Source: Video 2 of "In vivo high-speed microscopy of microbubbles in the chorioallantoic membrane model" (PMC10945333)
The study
The authors inject Definity microbubbles (an ultrasound contrast agent) into veins of the chorioallantoic membrane (CAM) of living duck embryos grown outside the shell, days 11-13 of incubation. They apply focused ultrasound and film the bubbles and small vessels at high speed while recording acoustic emissions.

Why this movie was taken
It is one of the single-vessel examples covering a range of pressures and vessel sizes. It shows one vessel, 44 µm in diameter, carrying red blood cells, given a single 5 ms pulse at about 1 MHz and 1.5 MPa peak negative pressure. Single panel, unlabelled transmitted brightfield (grey), 40x water objective, recorded at 10,000 frames/s with 2 µs shutter. The printed clock runs from -7.0 to +29.4 ms; zero is presumably about the start of the pulse. The file has 292 frames, about 0.125 ms apart on average, so some recorded frames may be missing. Individual bubble oscillations are too fast to resolve. No scale bar is seen in the frames shown.

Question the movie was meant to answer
What, if anything, do the microbubbles, vessel wall and blood cells do during and after the ultrasound pulse?

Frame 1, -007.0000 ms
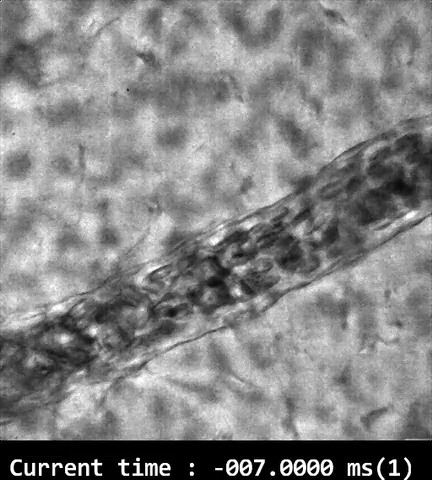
The chorioallantoic membrane is the duck embryo's gas-exchange organ, and this 44 µm vessel carries blood to or from its capillary bed; one still frame cannot say which way, or whether it is an arteriole or a venule. Haemoglobin absorption and refraction at cell edges make the red cells visible. Avian red cells are nucleated, flexible ovals, and here they crowd the lumen, overlapping through its depth, with paler, cell-poor plasma along parts of the wall. The wall shows as thin, nearly parallel lines, as expected for a young vessel of endothelium with probably only sparse mural support. The blurred dark patches in the surrounding tissue are probably capillaries and stromal cells at other depths.

Definity bubbles, lipid-shelled perfluorocarbon gas only a few micrometres across, should be circulating with the blood, but none can be told apart from the red cells here. Ultrasound makes such bubbles expand and collapse, and at 1.5 MPa they may fragment, merge, stream fluid and push or pull on nearby cells and endothelium. The pulse tests whether that happens and whether the wall holds.

At 7 ms before zero, the vessel is at its unsonicated baseline: both wall outlines look continuous, and no red cells are evident outside it.

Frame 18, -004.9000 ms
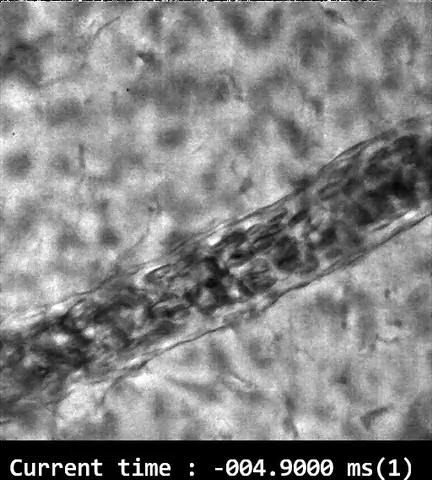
Blood is still flowing undisturbed before the pulse. Over 2.1 ms the red cells creep together along the vessel axis, toward the end where pale strands fan out from the outer wall. Gaps and cell edges in the lumen shift by about 1 to 2 µm, while the wall and surrounding tissue barely move, so this is flow rather than embryo movement. Taking the 44 µm width as a ruler, that is roughly 0.8 mm/s, and slower, near 0.5 mm/s, beside parts of the upper wall, as expected when the wall drags on the blood.

The crowded cells largely keep their neighbours and shapes, so they are being carried with little visible rearrangement. The embryo's heartbeat probably lasts a few hundred milliseconds, so this interval catches only a sliver of one cycle and cannot show pulsatility. Direction alone still does not tell arteriole from venule. Both walls remain continuous, and no bubble can be distinguished. This slow, shared drift is the baseline for judging any faster or diverging motion during sonication.

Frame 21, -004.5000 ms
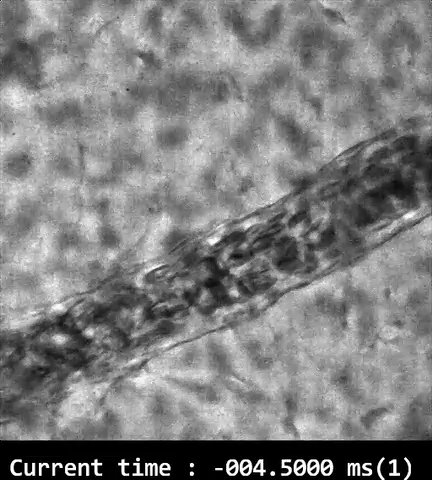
The vessel is still in its undisturbed state, with blood flow too slow to show clear movement over only 0.4 ms. At the roughly 0.8 mm/s estimated earlier, red cells should advance about 0.3 µm, near the limit of what can be followed here. The cells accordingly keep their neighbours, outlines and plasma gaps, and both walls hold their position. The slightly softer look across the whole field affects tissue and vessel alike, so it does not indicate cell swelling or haemoglobin loss.

A small dark-rimmed spot, a few micrometres wide, persists among the cells near the downstream end of the vessel. It is about the size of a Definity bubble, but a red-cell nucleus or overlapping cell edges could look the same, so it is only a candidate to watch. Without ultrasound driving it, a bubble would be expected simply to ride with the blood, and nothing here is pushing cells or wall.

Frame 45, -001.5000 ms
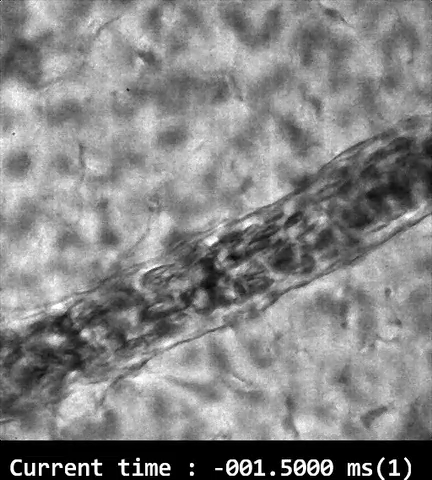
Blood keeps flowing steadily and passively, still before the pulse. Over 3 ms, the red cells edge about another 2 µm along the vessel in the same direction, or 0.7 mm/s, very slightly slower than at first. The clearest marker is an elongated cell profile near the upper wall, about midway along the vessel: its rounded leading end advances without visibly deforming, and its neighbours move with it. The shift builds gradually, with no jump, reversal or local scattering, as expected if the heart's pressure gradient alone is driving the cells.

The plasma gaps change shape only slightly, probably because cells at different depths move at slightly different speeds. The walls do not bulge or pull inward, and no red cells appear in the surrounding tissue. The small spot noted earlier does nothing to set it apart from the blood cells, so it remains unconfirmed as a bubble. If bubbles are present, they are not visibly disturbing the blood.

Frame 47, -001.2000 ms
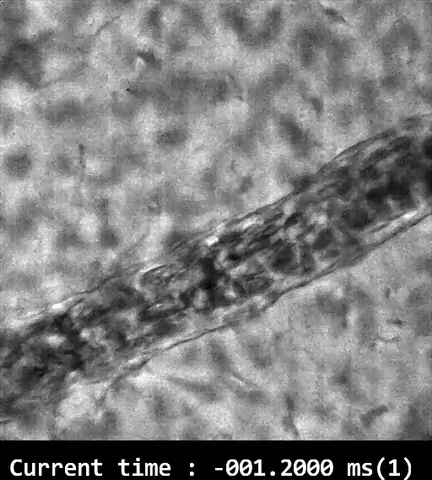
The vessel shows no visible change over this 0.3 ms, so it is still at its pre-pulse baseline. At the roughly 0.7 mm/s estimated earlier, red cells should advance only about 0.2 µm, too little to follow by eye. The cluster of rounded, dark cell profiles near the lower wall accordingly keeps its arrangement and the plasma gaps between its members, and both wall outlines stay continuous. The slight darkening spans tissue and lumen together, so it points to illumination or image processing rather than more haemoglobin in the vessel.

This stillness helps in reading what comes next. In other vessels, endothelial and mural cells take far longer than a millisecond, typically seconds, to contract or relax. Any wall movement or cell scattering within a few frames of the pulse would therefore be a passive, mechanical response to ultrasound or bubbles rather than vasoconstriction. No bubble can yet be identified.

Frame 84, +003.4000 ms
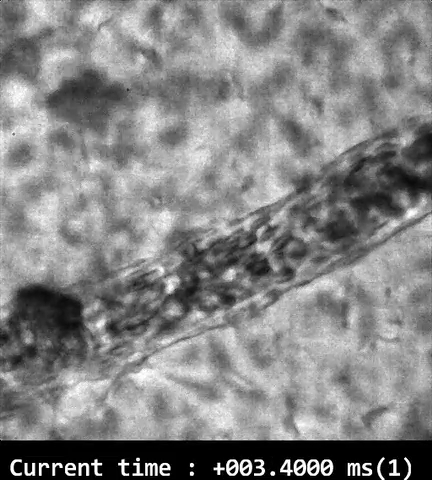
The pulse has set off violent bubble activity, which jolts the blood backward and drives gas out of the vessel. Nothing is seen at -0.1 ms; at 0.0 ms a dark mass about 40 to 50 µm across, probably an oscillating bubble cluster, blocks light near the downstream end, and its haze already crosses the upper wall. In that 0.1 ms, red cells upstream are thrown back about 3 µm, a brief flow reversal at tens of mm/s, as expected if expanding gas displaces blood. They then rebound past their starting places toward the mass, slowing to a few mm/s within half a millisecond. From about +0.6 ms, cells downstream of the mass also run toward it, opposite to their earlier flow.

The haze thickens into a plume that separates by about +2.8 ms and is roughly 100 µm away by +3.4 ms, speeding up from about 40 to 80 mm/s. Acoustic radiation force probably drives it, as in brain slices where bubbles leave vessels (PMC11798480). The lower wall is drawn about 1.5 µm toward the mass. The upper wall there is untraceable, so a breach is likely.

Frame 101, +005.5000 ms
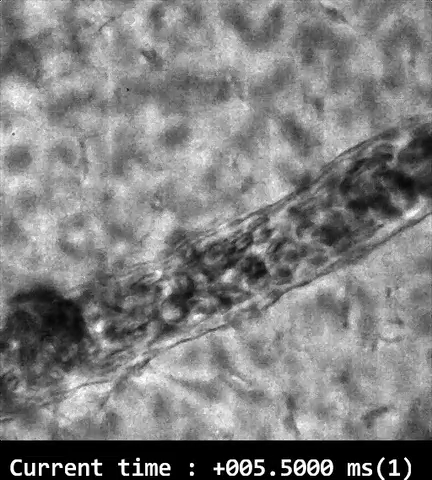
The plume has gone from the field, and the vessel around the mass is springing back while blood runs in from both sides. The plume keeps accelerating to well over 100 mm/s, and at +3.6 ms its front is almost at the edge of the imaged tissue; by +3.8 ms it is absent. Most likely it simply left the view, although break-up or loss of focus cannot be excluded. The tissue below the lower wall, drawn toward the mass earlier, relaxes most of the way by about +4.1 ms, before the pulse should end. That fits elastic recoil once the plume stopped pulling, rather than any contraction of the vessel.

The mass stays lodged at the upper wall, about 40 µm across, so it holds residual gas, compacted red cells, or both.

Upstream, red cells still advance toward it, slowing from about 2.5 mm/s to roughly 1 mm/s, close to their speed before the pulse. Downstream cells still flow backward toward it at 2 to 3 mm/s. The upper wall beside the mass has grown hazier, but escaped red cells cannot be identified individually.

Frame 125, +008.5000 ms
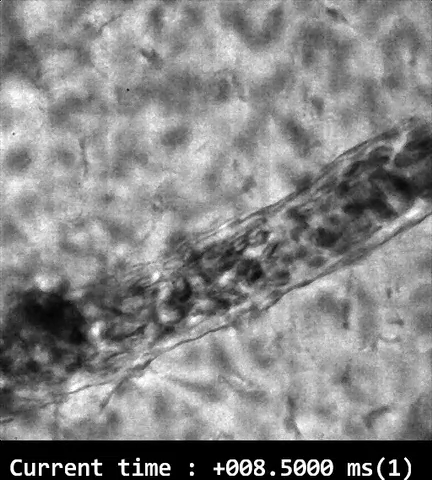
After the pulse should have ended, the mass settles and blood flows into it from both sides: it contracts into a darker, lumpier core. Its smooth upper bulge fades over about 1.5 ms and is replaced by a ragged edge with a bright spot just outside, while its upstream face hardly shifts. The dense part is now roughly 30 to 35 µm across. Without acoustic drive, a bubble cluster would probably lose gas or regroup, and the stretched wall could recoil. Coarse, cell-like profiles show more clearly below the core, favouring a mixture of trapped red cells and residual gas.

Upstream red cells advance about 2 to 2.5 µm in 3 ms, or 0.8 mm/s, about their speed before the pulse. Those beside the mass nearly stall along the upper wall but still pass at about 0.6 mm/s nearer the lower wall. Downstream cells move the opposite way, back toward the mass, by about 6 µm. Blood arriving from both directions must leave somewhere, so a leak through the upper wall or into another depth is likelier than a simple plug. The lower wall stays continuous.

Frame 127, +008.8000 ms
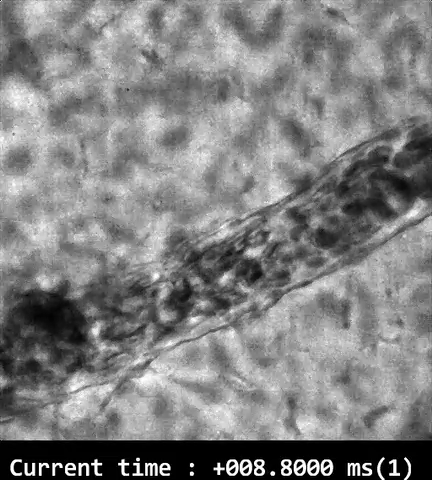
The damaged segment changes little over this 0.3 ms, so the violent, acoustically driven phase appears to be over. The mass keeps its dark core and ragged upper edge, and the bright spot just outside it persists. Material moving at the earlier plume's tens of mm/s would have travelled several micrometres or more by now, but nothing leaves the mass at that speed. Slow seepage through a damaged wall would be invisible over so short a time.

The slower blood flow continues in opposite directions on the two sides: upstream cells advance about 0.2 µm toward the mass while downstream cells return about 0.5 µm toward it. The damaged segment is therefore still drawing blood in. The mass's stability does not separate residual gas from compacted cells: perfluorocarbon dissolves poorly in plasma, and either could last this long. The lower wall remains continuous, while the upper wall beside the mass still cannot be traced.

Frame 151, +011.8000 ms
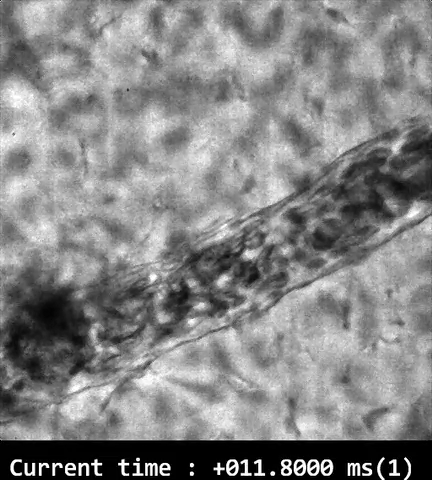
After the pulse, the mass is loosening and spreading past the vessel's former edge, most simply explained by blood leaking through a damaged upper wall. From about +9.8 ms its dense core narrows and loses its sharp rim, while a diffuse dark haze extends roughly 10 µm outward, covering the bright spot that had marked its outer edge. Material just outside drifts outward at about 0.5 mm/s, far slower than the acoustically driven plume, so blood pressure or elastic recoil could drive it. Drift of the mass out of focus could look similar, and no individual red cell can be followed outside.

Blood keeps converging on the segment, which supports a leak. Upstream cells advance nearly 2 µm in 3 ms, about 0.6 mm/s and only slightly below the pre-pulse speed, while downstream cells flow backward about 5 µm toward the mass. Cells touching its upstream face stay nearly still by the upper wall but pass at about 0.5 mm/s nearer the lower wall. Below the core, the dark profiles rearrange and paler gaps open between them. The lower wall holds.

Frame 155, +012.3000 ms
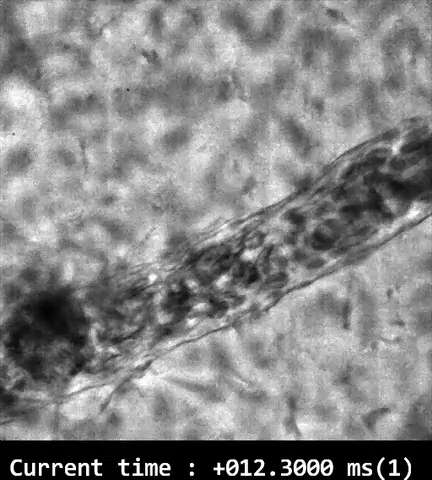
The damaged segment shows little progression over this 0.5 ms, so the spread beyond the vessel's former edge has slowed or become too small to follow. At its recent pace, the haze would have advanced only a fraction of a micrometre, and its blurred outer margin stays about where it was. Slight differences in its darkness accompany changes in sharpness across the whole field, so they do not show blood being added or drawn back.

The mass keeps its dark core, and the hooked pale gap against its upstream face, probably plasma or a refracting cell edge, neither closes nor opens. Red cells there hold still along the upper wall, while farther upstream they advance about 0.3 µm. Downstream cells are easier to follow: they return about 0.8 µm toward the mass, against the original flow. The pressure in the damaged segment is therefore probably still lower than on either side, as a leak would produce. The lower wall remains continuous.

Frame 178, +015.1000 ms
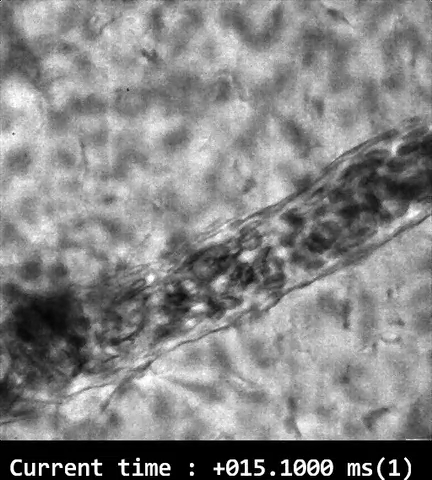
The damaged segment is probably leaking red cells into the tissue, now with more specific evidence than haze alone. Just outside the former upper wall, first one and then, by about +13.8 ms, two rounded dark profiles become distinct. Each is roughly 10 µm across, about the size of a duck red cell, and by +15.1 ms a paler gap separates them from the mass. This material drifts about 2 µm outward and along the vessel while tissue farther away stays put, so blood pressure or recoil of the stretched wall may have pushed cells through a breach. Stromal cells carried with moving tissue remain an alternative, because no cell is seen crossing the wall.

The mass loses its rounded downstream outline as red cells, flowing backward at about 1.3 mm/s, arrive from that side and merge with it. Its upstream face stays nearly fixed; cells there barely advance by the upper wall but slip past at about 0.5 mm/s lower down. Blood is therefore still converging on the segment rather than spreading downstream from it. The lower wall still holds.

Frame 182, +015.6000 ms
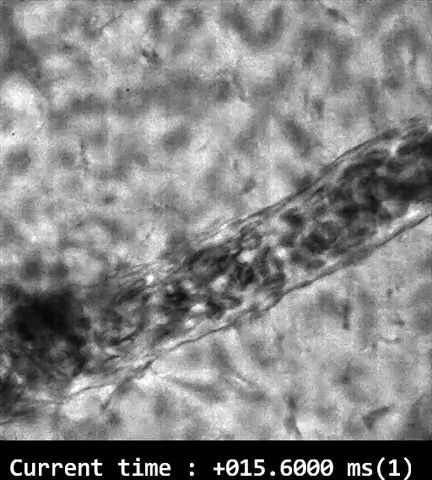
The damaged segment shows no clear change in form over this 0.5 ms, so no fast ejection of gas or blood is under way. The two rounded profiles outside the former upper wall keep their spacing and size. Any movement is below roughly 1 µm, which rules out transport at the earlier plume's tens of mm/s but not slow seepage. Red cells already pushed out and held by the surrounding tissue could look like this, but so could stromal cells, so their identity stays open.

The mass keeps its dark core and upstream face, and the thin, streaked cell edges just upstream hold their arrangement. Those streaks lie along the vessel axis and are probably deformed red cells or folds of the damaged wall. Blood continues to close in slowly from both sides: about 0.3 µm from upstream and about 0.6 µm from downstream, the latter still against the original flow. The lower wall remains continuous.

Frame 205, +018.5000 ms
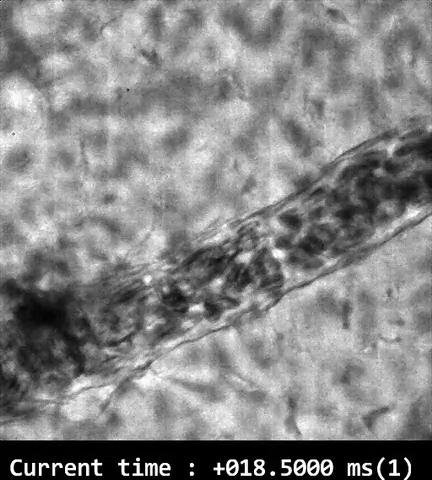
Blood gathered at the damaged segment is still rearranging, though no longer violently. The mass's densest part shrinks toward the former upper wall, while its lower half thins into a mottled pattern of cell-sized profiles and pale gaps. This fits compacted red cells separating while residual gas shrinks or regroups nearer the upper wall, although gas cannot be distinguished from stacked cells.

Outside that wall, the two rounded profiles drift about 2 µm and, after about +16.6 ms, blur together into an irregular patch, with a pale spot opening between them and the mass. The surrounding tissue keeps its pattern, so the change is local. It makes undisturbed resident stromal cells less likely and favours mobile material such as escaped red cells, though tissue recoiling through focus could look similar.

Upstream red cells advance about 1.8 µm in 2.9 ms, or 0.6 mm/s, close to the pre-pulse speed, and downstream cells return about 4 µm toward the mass. Those against its upstream face stall by the upper wall but still move lower down. The lower wall remains continuous.

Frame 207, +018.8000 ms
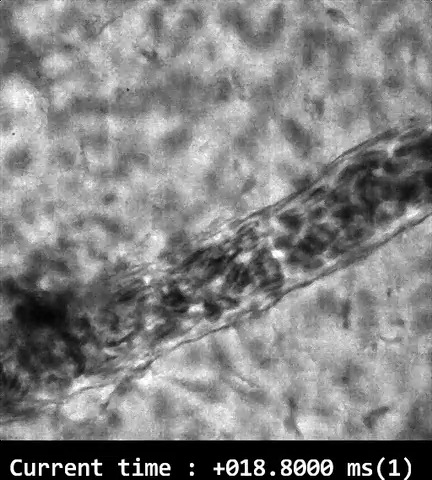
The damaged segment shows no clear change over this 0.3 ms, so the loosening of the trapped blood proceeds too slowly to register here. The mass keeps its densest part against the former upper wall and the mottled, cell-sized profiles below it. The irregular patch outside that wall and the pale spot separating it from the mass also stay in place, so any leak is slow seepage at most, with no renewed jetting of gas or cells.

Upstream and downstream cells each move only about 0.2 µm, toward the mass from opposite sides, so the inflow persists but its strength cannot be judged here. The retained mass is probably still held mechanically, as jammed red cells and perhaps residual gas: in other injured vessels, thrombocyte adhesion and clotting take seconds or longer, far beyond the time elapsed since the pulse. The lower wall remains continuous.

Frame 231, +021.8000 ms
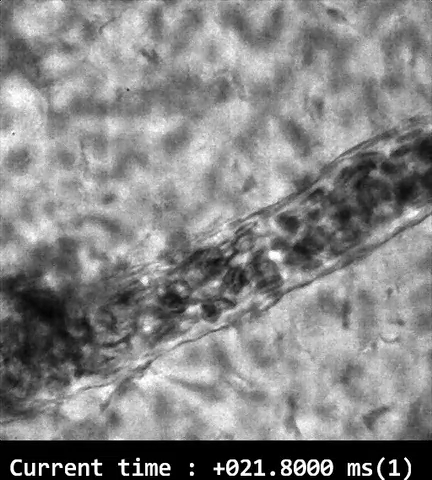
The blood in the damaged segment keeps redistributing while more arrives slowly from both sides. From about +20.3 ms, the mass's compact dark core stretches into an oblique band reaching downstream along the former upper wall, and the mottled region below it darkens and fills in. The shrinkage noted earlier has therefore not continued. Red cells returning from downstream, about 2 µm in 3 ms, probably add to the band and restack, perhaps around residual gas; a collapsing or shrinking bubble could also change the shape, but no gas outline is visible.

That backward flow has weakened to about 0.7 mm/s, less than half its speed soon after the pulse, so the pressure difference drawing blood back is probably fading. Just upstream, several red cells now look rounder and less streaked, which may be elastic recovery or turning of these flexible ovals. Farther upstream, cells advance nearly 2 µm, about 0.6 mm/s, while those touching the mass hardly move by the upper wall. The patch outside shifts about 1.5 µm outward and along the vessel as the pale spot beside it dims. The lower wall remains continuous.

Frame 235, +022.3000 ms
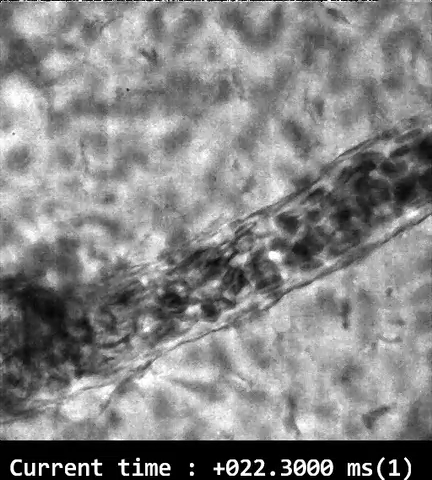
The damaged segment shows no clear change in form over this 0.5 ms, so the redistribution of trapped blood has paused or is too slow to register. The oblique dark band keeps its course along the former upper wall, and the cell-sized profiles below it hold their places. The band looks slightly darker at the end, but sharpness and contrast change across the whole field, so this does not show added cells or gas.

Any residual gas is therefore not visibly collapsing or expanding, though slow dissolution would be undetectable here. The curved, streaked cell edges against the upstream face also stay put. Blood still closes in from both sides, by about 0.3 µm from upstream and 0.4 µm from downstream, so the return flow has not yet stopped. The patch outside the upper wall keeps its outline, which excludes renewed jetting but not seepage, and the lower wall remains continuous.

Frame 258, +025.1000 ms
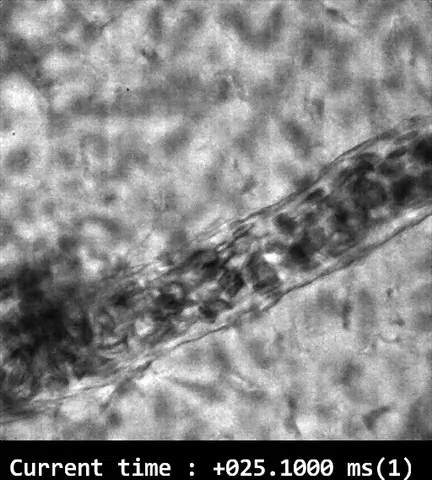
The damaged segment is probably pushing more blood-rich material outward through the upper wall, slowly. From about +23.3 ms, the oblique band along that wall loses its crisp upper margin, and by +25.1 ms its darkness merges with the patch beyond the wall. Material there moves about 2 µm, outward and along the vessel toward its upstream side, at roughly 0.8 mm/s, consistent with blood pressure or tissue recoil and far slower than the acoustically driven plume. Shrinking or shifting gas, or material tilting through focus, could also redraw the margin, and no single red cell is seen crossing.

Within the lumen, the darkest part re-forms closer to the upstream face, while the region below breaks into distinct, streaked cell profiles separated by pale gaps. Jammed red cells are therefore still restacking. Farther upstream, cells advance about 2 µm in 2.8 ms, or 0.7 mm/s, matching the pre-pulse flow, and downstream cells still return at about the same speed. Only cells by the mass's upper side lag. The lower wall remains continuous.

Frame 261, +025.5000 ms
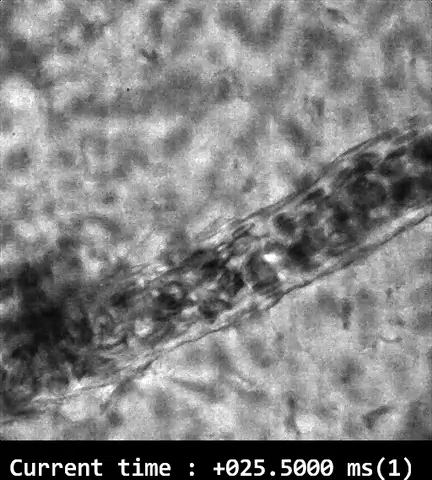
The damaged segment shows no clear change over this 0.4 ms, so any outward spread of blood-rich material is too slow to register by eye. At the roughly 0.8 mm/s seen just before, the dark margin beyond the former upper wall should have advanced only about 0.3 µm, and it stays joined to the outer patch with much the same outline. The dark core looks slightly denser only as contrast falls across the whole field, so this does not show added red cells or gas.

The jammed red cells also hold their arrangement: the streaked profiles and pale gaps against the mass's upstream face keep their shapes. Cells upstream and downstream each shift only about 0.2 µm toward the mass. Restacking, inflow and outward creep therefore show up over milliseconds rather than frame to frame, which fits slow, pressure-driven adjustment rather than sudden bubble collapse. The lower wall remains continuous.

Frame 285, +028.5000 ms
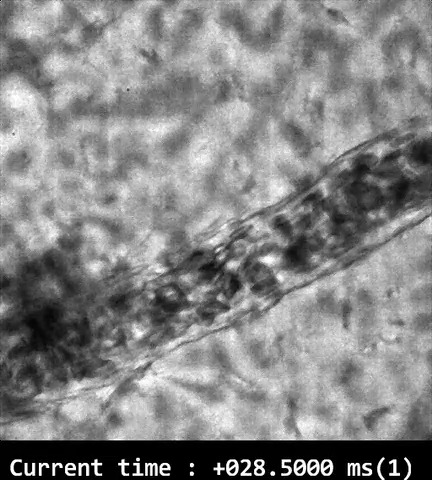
The damaged segment still seems to be shedding blood-rich material outward, slowly. The dark patch beyond the former upper wall creeps about 2 µm farther over 3 ms, or roughly 0.7 mm/s. From about +27.0 ms a paler zone opens between it and the core. The surrounding tissue keeps its pattern, so this is local. Red cells pushed through a breach by blood pressure, then separating from the plug, would explain it; a torn wall or residual gas shifting through focus could look similar, and no single cell is seen crossing.

Meanwhile the core contracts to a smaller dense knot inside the former lumen, and cell-sized rounded profiles become clearer below it, near the lower wall. Jammed red cells are probably still loosening, although earlier loosening partly reversed, so this need not be clearance. Upstream cells advance about 2 µm, or 0.7 mm/s, the same as before the pulse, and those below the mass pass at about 0.5 mm/s. Downstream cells still move back toward the mass by about 2 µm, so normal direction has not returned there. The lower wall remains continuous.

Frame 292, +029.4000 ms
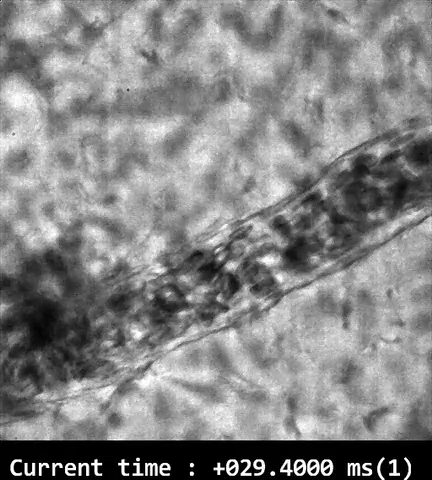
The damaged segment is still settling as the recording ends, with slight restacking and outward creep over this 0.9 ms. Just below the dark core, near the lower wall, a curled, cell-sized profile changes outline. This is probably a jammed red cell turning or unfolding, though a small focus shift could contribute. The patch beyond the former upper wall moves roughly another 1 µm outward while the core keeps its place. Upstream red cells advance about 0.5 µm and downstream cells return about 0.7 µm toward the mass.

About 24 ms after the pulse should have ended, then, the vessel has only partly recovered: upstream flow is back to its earlier speed and direction, but blood just downstream still runs backward, a dark mass of cells and perhaps gas remains, its upper wall is untraceable, and blood-rich material probably lies outside. The lower wall appears continuous. Rupture with leakage remains the simplest reading, and explains why blood converges from both sides. Clotting, vasoconstriction or sealing would need seconds or longer to judge, and residual gas is still unresolved.

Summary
The chorioallantoic vessel carries nucleated, flexible red cells within a thin wall. From -7.0 to -0.1 ms, blood drifted passively at roughly 0.7 mm/s, with both walls intact and no identifiable bubble. At 0.0 ms a dark mass about 40 to 50 µm across, probably clustered, oscillating gas mixed with red cells, appeared near the downstream end, with haze already crossing the upper wall. Upstream red cells were thrown back about 3 µm within 0.1 ms, then surged forward. The haze became a plume that reached about 100 µm away by +3.4 ms, accelerated past 100 mm/s, and had probably left the field by +3.8 ms. Acoustic radiation force probably drove it. The lower wall was drawn about 1.5 µm toward the mass and sprang back.

After the pulse's expected end near +5 ms, slower mechanics took over. The mass became lumpy, and dark material spread outward by roughly 15 µm, at under about 1 mm/s. Upstream flow settled to 0.6 to 0.7 mm/s, close to baseline. Downstream cells flowed backward toward the mass, at about 2 mm/s at first and about 0.7 mm/s by the end.

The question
The movie answers this largely. Bubbles are not resolved individually, but the dark mass and plume (0.0 to +3.6 ms) strongly suggest bubble clustering and extravasation during sonication, as the authors' caption states. The pulse briefly reversed upstream flow, and normal direction returned there within about 0.3 ms; just downstream, reversal lasted to the final frame. The upper wall becomes locally untraceable and stays so; the lower wall appears continuous. Rupture with leakage is the simplest reading, supported by blood converging from both sides, the spreading haze, the cell-sized profiles outside (+13.8 to +15.1 ms) and the later outward creep. No cell is seen crossing, unlike the paper's 41 µm vessel at 2 MPa, where cells visibly emerge through a gap. Red cells stall beside the mass at the upper wall but pass below it. The authors call the retained mass a clot; these frames cannot separate coagulated blood from mechanically jammed cells and gas.

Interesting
First, damage is confined to one segment and one side. A bubble cluster, radiation force or a weak wall could explain this. I am confident of the localisation but not its cause. Repeating the pulse with the beam direction changed, with labelled bubbles and endothelium, would separate these.

Second, the damaged segment acts as a sink: blood enters from both ends for more than 20 ms after the pulse. I am confident of the opposing flows. A leak lowering local pressure is my preferred cause; shrinking gas, wall recoil or an unseen branch at another depth could contribute. A plasma tracer, imaged at several depths, would show where the blood goes.

Third, upstream flow recovers although the mass remains, so the mass is not a complete plug. The downstream reversal weakens with time, perhaps because the breach is filling with cells. This is tentative, since heartbeat phase is uncontrolled. Filming whole heartbeats, with labelled thrombocytes, would test whether sealing follows and restores flow.

